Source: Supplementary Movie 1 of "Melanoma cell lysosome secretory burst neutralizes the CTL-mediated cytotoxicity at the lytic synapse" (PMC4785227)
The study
The authors film and measure what happens at the contact between human CTL and the cells they attack, comparing melanoma cells with JY cells, an EBV-transformed human B-cell line commonly used as a CTL target.

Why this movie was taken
It is the JY recording, paired with a similar one of a melanoma cell. The JY cell was pulsed with the antigenic peptide that the CTL recognise. CTL are loaded with TubulinTracker Green (green, tubulin). Propidium iodide (PI, red) is in the medium at 200 µM; it can enter a cell through pores in its membrane and is used here to monitor perforin pore formation. Single panel: fluorescence over a transmitted-light image, live confocal laser scanning microscopy at 37 °C. The caption gives 1 hour of recording, but the printed clock runs from 00:00 to 10:48, read here as minutes:seconds. Scale bar 5 µm.

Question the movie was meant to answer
After a CTL contacts the JY cell, does PI enter the target cell, and if so when, where and how strongly?

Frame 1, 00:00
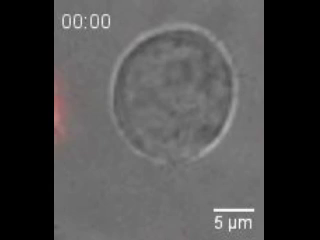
The round cell, about 15-16 µm across, is most likely the JY target, a B cell presenting the antigenic peptide on HLA class I. A CTL whose T-cell receptors recognise that complex normally builds a synapse, turns its microtubule-organising centre toward the contact, and releases lytic granules there. Perforin from those granules inserts into the target membrane and, with calcium, assembles into pores that help granzymes reach the cytosol and start apoptosis. TubulinTracker should mark the arriving CTL and, if resolved, the direction of its microtubules. PI cannot cross an intact membrane and brightens strongly on binding RNA or DNA, so its entry would report a breach, with perforin the expected cause. At 200 µM, even a brief or small leak might be detectable, before any general loss of membrane integrity.

For now the target is unattacked: no tubulin-labelled CTL touches it, and its interior shows no PI signal above background. Its outline is nearly round, with only a small irregularity on the lower margin and no blebs, which fits an intact plasma membrane and makes this the baseline for any later entry. The PI-bright object cut off by the field edge, separate from this cell, is probably an already permeable dead cell; it shows that the dye is present and detectable.

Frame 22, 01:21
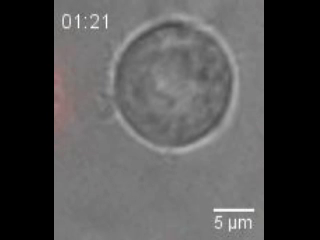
The JY cell is still unattacked and its membrane still excludes PI: no signal rises above background inside it, and no tubulin-labelled CTL has reached it. It is alive and active, though. Its cytoplasmic texture keeps rearranging, and its surface sends out small projections. One appears on the side away from the PI-bright object at about 00:14 and is soon gone; from about 00:52 the opposite side roughens, and by 01:07 to 01:21 a thin, fringed protrusion extends a micrometre or two there and persists. EBV-transformed B cells commonly carry actin-driven villi and ruffles, so this is probably spontaneous motility. A thin CTL leading edge with few microtubules is possible but unsupported without tubulin signal.

The neighbouring PI-bright object brightens and then fades, probably by moving through focus or across the field edge, so it says nothing about this target's membrane.

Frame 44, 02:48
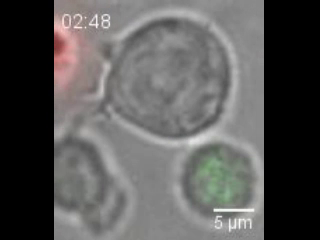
CTL now settle around the JY cell, but its membrane still excludes PI. From about 01:55 several cells drop in from above the focal plane. One passes the target's upper flank at 02:00 to 02:04, shows tubulin there by 02:09 and moves off by about 02:19. By 02:04 another strongly tubulin-labelled CTL lies nearby, its signal concentrated on the side toward the target, as a microtubule-rich region around the organising centre might look. A third, rounded and refractile, overlies and then slides off the target's lower margin between 02:00 and 02:33. Its tubulin appears at 02:38 as it comes into focus, so it is itself a CTL. By 02:48 it lies close beside the target, but the blurred edges leave actual contact uncertain. Its tubulin is spread through the cell without a focus toward the target, so no polarised synapse is evident.

The target also loses its roundness: the margin facing the PI-bright object is drawn into two anchored corners as the fringe broadens. Adhesion is probable, whether to the substrate or a neighbour. PI haze beside it stays outside the cell.

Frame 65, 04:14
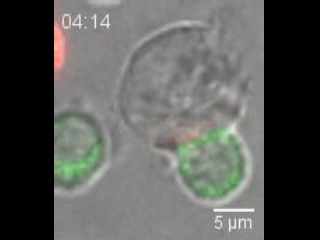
The CTL has engaged the JY cell and, by about 04:00, the target's membrane is breached at the contact. PI appears just inside the JY cell as a faint patch against the synapse, absent at 03:55, and by 04:14 forms a band strongest toward one end while the rest of the cell stays dark. Local entry with binding to nearby RNA fits perforin pores; general lysis should label the whole cell and its nucleus. The CTL is still just clear of the target at 02:57 and touches it by about 03:07, so the breach follows in a little under a minute.

The CTL flattens against the target, its tubulin lying in a rim around the probable nucleus. Its brightest patch, perhaps the organising centre, stays opposite the contact through about 04:09 and has faded by 04:14. A weaker patch sits at one corner of the contact from about 03:40, near where PI first enters, but no dominant focus lies at the synapse when PI appears. Granule release may therefore precede full polarisation, as reported in some other CTL (PMC5826174).

The target's flank beside the synapse ruffles from about 03:40, before visible PI. Its fringed attachment fades between 03:07 and 03:21, so any adhesion was probably temporary, although the focal plane had just shifted. The second CTL extends protrusions but shows no firm contact.

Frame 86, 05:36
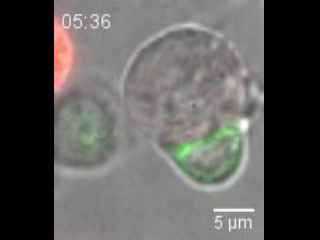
The target's first breach is small but stays open: the PI band at the synapse is strongest until about 04:33 and then evens out, yet the JY cell as a whole keeps gaining dye, its average tint at least doubling between 04:33 and 05:31. The dye spreads inward from the contact, the far side filling last. The band therefore fades by spreading, while PI probably continues to seep in through a few pores; slow binding of dye already inside could add to the rise. Calcium entering through perforin pores is known to trigger membrane repair (PMC8410835), which may be keeping the leak small, but the frames do not show it closing. No bright nuclear staining appears, as full permeabilisation would give.

The CTL polarises as this hit unfolds. Its tubulin shifts from the far rim to the contact between 04:14 and 04:33, and a bright patch forms at one end from about 04:43 to 04:57, near the initial PI entry, as the cell flattens into a broad cap. Reorientation thus trails first PI entry by only about half a minute. The patch may be the organising centre, but microtubule bundling could look similar.

The target's ruffles smooth out by about 04:43, while a projection, or possibly a neighbouring cell, persists beside the synapse. The target has not visibly blebbed extensively or collapsed. The second CTL still makes no clear contact, and its dimming is probably defocus.

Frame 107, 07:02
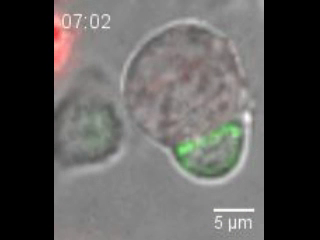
The JY cell takes no clear second hit, but the first leak has not stopped: no new PI band forms at the synapse, while the cell's faint tint deepens by about half or more between 05:31 and 07:02, ever more slowly. Residual entry through a few surviving pores would explain this, with gradual repair slowing it; slow binding of dye already inside would look similar. From about 05:50 the tint becomes patchier, with weak streaks deep in the cell, away from the contact, probably where dye collects on RNA-rich cytoplasm or the nucleus. The nucleus does not light up strongly, so the membrane still limits entry. Granzymes may already be inside, but PI cannot report them.

The CTL stays locked on, its microtubules concentrated in a band along the contact as its far rim dims. The patch at one end is brightest at about 05:45 to 05:55 and then persists more weakly, consistent with an organising centre docked at the synapse, though a second spot of similar brightness at the opposite end by 07:02 makes that uncertain.

The target rounds up, and the projection beside the synapse shrinks away; blebbing is not evident. The second CTL moves up close to the target, without tubulin focused toward it.

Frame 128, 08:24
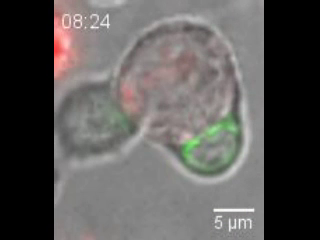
A second CTL now attacks, and the JY cell's membrane is breached at a new site. The tint left by the first hit has nearly levelled off by about 07:16. This CTL touches the target at about 07:21 to 07:31, dents it by 07:36 and spreads into a broad contact by 07:55. PI is barely visible just inside the target there at 08:19 and is a clear local patch by 08:24. Entry thus comes about a minute after first touch, much like the first CTL's delay, and within half a minute of broad contact. Its position fits fresh perforin pores from this CTL better than redistribution of dye from the first hit, although the faint streaks deep in the target also brighten slightly from 08:14. The nucleus still does not fill with PI, so the damage remains local.

The second CTL's weak tubulin signal shifts toward the contact by 08:14 and gathers at one end by 08:24. Its microtubules may therefore be reorienting as it strikes, but changing focus could contribute. The first CTL keeps its tubulin band at the synapse; a small pinkish spot beside it is too weak to show renewed entry. The target bulges between the two contacts, without clear blebbing.

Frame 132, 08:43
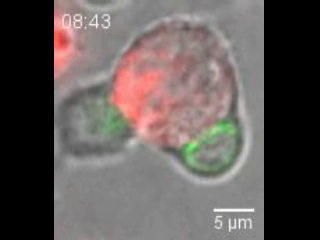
The second CTL's hit becomes a much larger breach than the first. PI just inside the JY cell jumps from a faint patch to a bright band along this contact by 08:28, then advances about 5 µm inward by 08:43, filling roughly a third of the visible cell. Brightness stays highest near the synapse as the stained area grows, so dye is probably still entering through many or longer-lived perforin pores. A free molecule this small should cross the cell in about a second; the slow, uneven front suggests that PI is captured by successive RNA-rich regions as it moves in. The far side remains only faintly tinted, and nuclear filling is not clear.

The second CTL's tubulin becomes more distinct beside the breach, supporting reorientation during the strike. Neither CTL takes up visible PI, consistent with CTL's known resistance to their own perforin. PI reaches the target's margin near the first CTL by spreading from the new site, without a separate band there. The target's outline roughens slightly, but definite blebs are absent.

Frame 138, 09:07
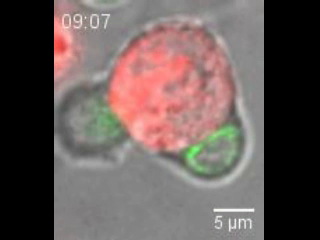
The second CTL's breach is still letting PI into the JY cell, and the target now loses its dye-free far side. Strong staining grows from about a third of the visible cell to more than two-thirds by 09:07, while the synaptic side stays bright, so the dye is not merely diluting inward. The cell gains PI signal more than twenty times faster than at the start of the first hit, probably because far more pores have formed or are still being added than repair can handle.

The front remains uneven, supporting capture by RNA-rich structures. A deep patch where faint streaks lay earlier brightens by 08:52, then merges with the stain, while PI-poor islands, perhaps organelles, persist. The far cytoplasm turns granular and pinker by 09:02 to 09:07. The nucleus cannot be identified confidently, so its filling remains unresolved.

Both CTL stay attached and largely PI-free, and the first keeps its tubulin band at the synapse. The second rounds up slightly and extends a small protrusion from its free margin. The target neither blebs nor swells obviously, so permeabilisation precedes visible collapse.

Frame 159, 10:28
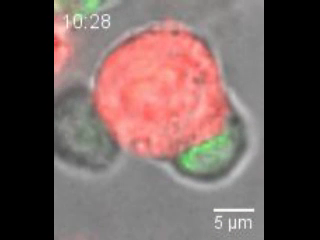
The JY cell has now lost its barrier throughout: PI stains the far side strongly by about 09:31, and the synapse-to-far-side gradient is nearly gone by 10:00. The cell filled in little more than a minute from the second CTL's first visible PI entry. Afterwards the signal changes little, but about half of the stained area is at the display limit, so continued entry can no longer be judged and any extra brightness of the nucleus would be hidden.

As PI-poor islands fade, a curved internal boundary and compact bright spots persist from about 10:00. They may be the nucleus and nucleoli, though nuclear filling remains unproven. The target broadens slightly, and a small PI-stained projection appears on its upper margin by 10:14, perhaps an early bleb; it has not collapsed.

The second CTL's tubulin signal, strongest at the contact at about 09:07 to 09:21, becomes faint and diffuse by 09:50, suggesting its polarity relaxes after the strike, although defocus could contribute. The first CTL stays polarised, and both largely exclude PI. Another tubulin-labelled cell enters nearby without touching the target.

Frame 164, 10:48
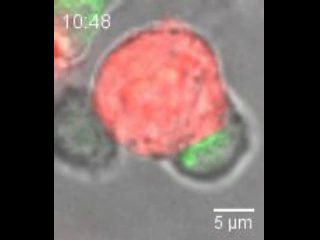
The JY cell is now a permeabilised but uncollapsed target: PI stays high throughout, with no renewed gradient at either synapse, and its curved internal boundary and compact spots persist. The small projection on its upper margin neither grows nor retracts, which weakens my early-bleb reading. The movie ends before any clear apoptotic blebbing, so it shows the breach but not the final mode of death.

The first CTL remains attached, its tubulin narrowing into a band along the synapse with a bright patch at one end. It therefore keeps its polarity although the target is already breached; prolonged TCR signalling from antigen still on the surface is a likely reason. The second CTL's outline becomes more ragged, perhaps as it remodels its cortex or begins to detach, but it still touches the target. A tubulin-labelled cell, probably a third CTL, advances over or against the neighbouring PI-bright object from 10:38, without reaching the JY cell.

Overall, PI entered locally at both contacts: as a weak, slow leak over about three minutes at the first, then fast enough at the second to fill the cell in little more than a minute.

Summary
Human CTL kill by forming a synapse on a target that presents their peptide and secreting perforin, whose pores help granzymes enter. Here the JY cell excluded PI until a CTL touched it at about 03:07. By 04:00 PI appeared as a faint patch inside the target along that contact. The local band evened out after about 04:33, but the cell as a whole kept slowly gaining PI until about 07:16, so the first breach was small and long rather than brief. The first CTL's tubulin shifted to the synapse between 04:14 and 04:33, formed a bright patch there by 04:57, and stayed to the end.

A second CTL touched the target at about 07:21 to 07:31 and formed a broad contact by 07:55. PI was faint there at 08:19, formed a bright band at 08:28, covered more than two-thirds of the cell by 09:07 and stained the far side by about 09:31. The second CTL's tubulin gathered at the contact during this strike, then dispersed. Neither CTL visibly took up PI. The target ended permeabilised, without collapse or clear blebbing, so its final mode of death is not shown.

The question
Yes: PI enters the JY cell twice, each time first at a CTL contact and about a minute after first touch. Entry at the first contact begins by 04:00 and is weak, leaving a faint, patchy tint that deepens over about three minutes. Entry at the second contact begins at 08:19 to 08:24, raises the signal more than twenty times faster, and fills the cell in little more than a minute; the 10:48 frame shows it still full.

The movie answers when, where and how strongly clearly for this one cell, in relative terms, although the final PI level is clipped by the display. That perforin made the pores is only inferred, nuclear filling is unresolved, and the intervals depend on reading the clock as minutes and seconds.

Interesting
The second hit overwhelmed a target that had limited the first to a slow leak. The first may have exhausted membrane repair, or the second CTL may have released more perforin; in other targets sublethal CTL hits add up (PMC8410835). The difference is clear, the cause uncertain. Calcium and repair-protein reporters in targets hit once or twice, with perforin-deficient CTL as controls, could separate these.

The first CTL's tubulin dominated at the synapse only about half a minute after PI entered, then stayed. Early granules may not need a docked centrosome (PMC5826174), and persisting antigen may hold polarity. I am only moderately confident in the order: the interval is short, a weaker tubulin patch already sat at one corner of the contact, and a single focal plane could miss the centrosome. Centrosome and granule-fusion reporters imaged in 3D would test it.

PI crossed the target as a slow, uneven front, taking about a minute where free dye needs about a second. RNA-rich structures probably capture it, though sustained, limited entry would also slow filling. I am fairly confident in the slow front, less so in its cause. Comparing PI with a non-binding dye of similar size, or RNase-treating permeabilised cells, would test it.

